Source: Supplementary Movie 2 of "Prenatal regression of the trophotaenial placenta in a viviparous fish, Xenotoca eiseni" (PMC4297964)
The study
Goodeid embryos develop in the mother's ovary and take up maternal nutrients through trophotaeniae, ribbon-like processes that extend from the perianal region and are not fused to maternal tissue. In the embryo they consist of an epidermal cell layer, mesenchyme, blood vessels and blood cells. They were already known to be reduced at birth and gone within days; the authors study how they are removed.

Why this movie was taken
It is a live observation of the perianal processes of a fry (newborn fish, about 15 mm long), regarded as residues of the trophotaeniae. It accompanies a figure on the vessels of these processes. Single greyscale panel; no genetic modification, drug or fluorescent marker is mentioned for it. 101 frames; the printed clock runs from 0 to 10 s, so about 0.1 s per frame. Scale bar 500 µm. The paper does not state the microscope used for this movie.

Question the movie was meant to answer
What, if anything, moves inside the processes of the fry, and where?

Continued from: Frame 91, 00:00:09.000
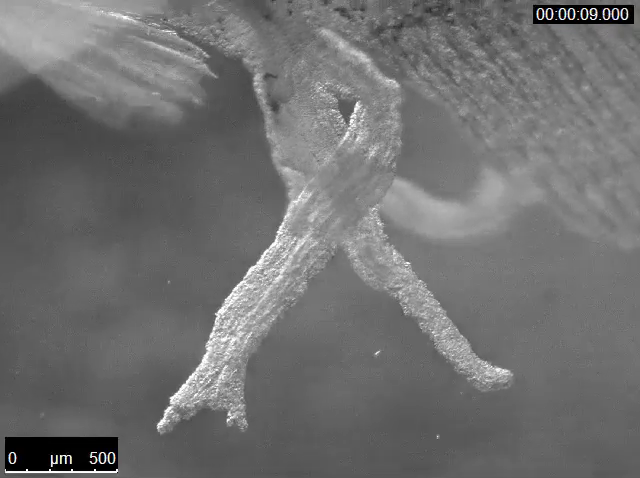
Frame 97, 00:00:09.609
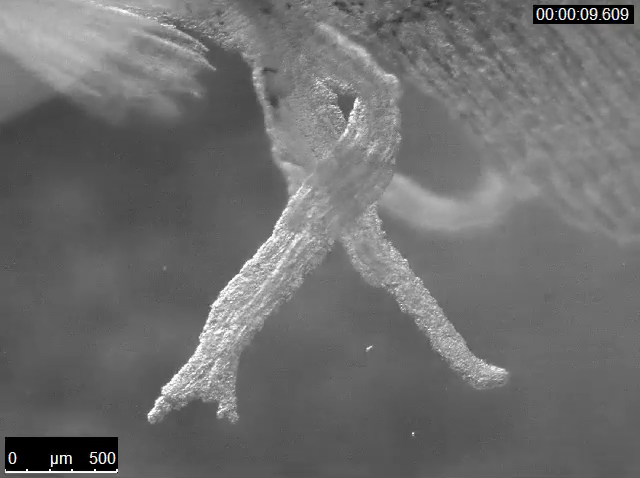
The fry's upstroke gives way to another downstroke, and its residues return toward the trunk, as after the previous thrust. The perianal base first moves about 10 µm farther outward, then returns about 35 µm. The broad ribbon's forked end shifts little until about 9.3 s, then travels nearly 60 µm, about 40 µm of it in the last 0.2 s. The blurred fin margin ends roughly 140 µm lower. Recoil of the body probably accounts for the root's movement and more than half of the tip's, and water for the extra bending.

The particle nearest this ribbon supports that: it coasts outward and sideways about 50 µm in the first 0.1 s, pauses, then returns about 100 µm toward the trunk. The slender tip, farther from the fin, moves only about 20 µm.

The granules keep their arrangement through the pause and travel with the tissue afterward, while the vessel lanes at the forked end go on flickering. Blood flow there remains the likeliest explanation, though I can follow no single cell.

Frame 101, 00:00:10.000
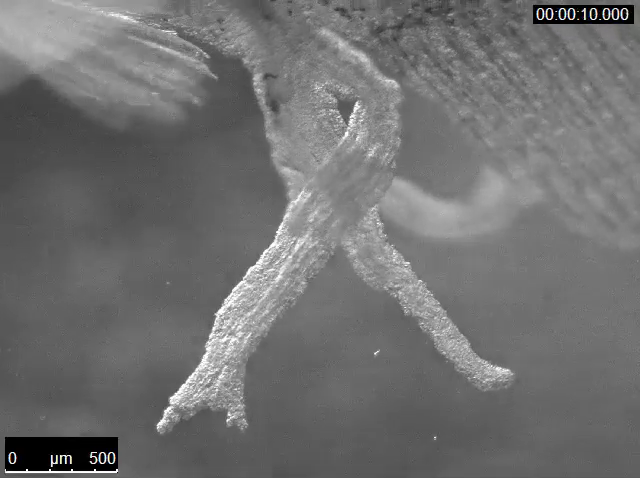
The fry finishes its downstroke, then begins another fast upstroke that thrusts its body outward, about 1 s after the last thrust. The blurred fin margin is lowest near 9.8 s, when bright patches return on the smaller fin, then rises roughly 240 µm. Over the last two 0.1 s steps the perianal base moves outward nearly 50 µm. Recoil therefore remains likely, although rhythmic trunk muscle activity would look similar.

The broad ribbon's forked end drifts about 25 µm toward the trunk until 9.8 s, then swings outward about 80 µm, roughly 1.7 times as far as its root. The nearest particle reverses with it, swept outward about 140 µm, while the slender tip shifts about 30 µm, so water probably adds the extra bending.

Over 10 s, the residues stay attached, with no visible shedding or contraction. The large movements are carriage by the body and passive bending. Beneath them, the same lanes of the broad ribbon's forked end flicker in nearly every stretch and match vessels known to carry blood, so this end is probably still perfused. Whether the slender process is perfused stays open.

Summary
Before birth, trophotaeniae serve as the embryo's placenta: their epidermis takes up maternal nutrients, and vessels in the mesenchyme connect it with the circulation. In this newborn fry they remain as at least two soft residues hanging from the perianal region, one broad and forked, one slender, with a probable third behind.

Over 10 s they stay attached, neither contracting nor visibly shedding. Their large movements are passive. A fin sweeps down near 0.7–1.1 s, rises fast at 1.8–1.9 s, is held up until about 2.4 s, sinks slowly, then sculls from about 3.6 s with cycles of 0.8–1.2 s. The body mostly moves opposite to it: toward the trunk side on downstrokes, outward on upstrokes. Fast upstrokes near 5.7, 7.8, 9.0 and 10.0 s thrust the base outward about 30–50 µm within 0.2 s. Recoil is the likely cause, although trunk muscles may contribute. In these thrusts the forked tip travels about 1.6–1.8 times as far as its root, probably because the fin's wake bends it.

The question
Blood probably still moves inside the broad process, as far as its forked end. No single cell can be followed by eye. But once the ribbon's own movement is allowed for, brightness in that end flickers along narrow lanes, with about one and a half times the variance of the tissue between. The lanes appear in nearly every stretch, including the calm ones at 2.0–2.5, 2.8–3.6 and 3.6–4.9 s. They coincide with vessels in the authors' enlarged recording of the same end, and the match is lost when the vessel pattern is shifted. In that recording, cells stream toward the tip at roughly 0.12 mm/s in one vessel, and some return toward the base in a neighbouring one. This movie alone gives only a weak sign of tipward drift and does not establish the return. Flow in the slender process, and at the blurred base, remains unresolved. Thus, in this fry, loss of the placental role has not stopped the circulation.

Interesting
1. In the enlarged recording, moving cells concentrate in one branch of the fork and turn back before its outermost lobe. Perfusion may retreat from the tips first as the residue regresses, or focus may hide the last vessels. Confidence is moderate for the pattern and low for its cause. Filming the same fry daily, with a dye in the blood, would test this.

2. The distal ribbons look coarsely granular, whereas the pigmented base looks finer even when fairly sharp at 4.9 and 7.7 s. The epidermis may be shrinking or losing cells while vessels beneath still carry blood, or may retain its absorptive surface. Confidence is low to moderate, since focus and lighting contribute. Electron microscopy and cell-death staining along the ribbon, repeated over days, would separate these.

3. Fin strokes repeatedly bend the broad ribbon. This could stir water at its surface or help detach weakened tissue. The coupling is fairly secure, but any function is a guess. Compare residue loss in fry kept in still and gently flowing water, and film fin, trunk and residues together at higher speed.

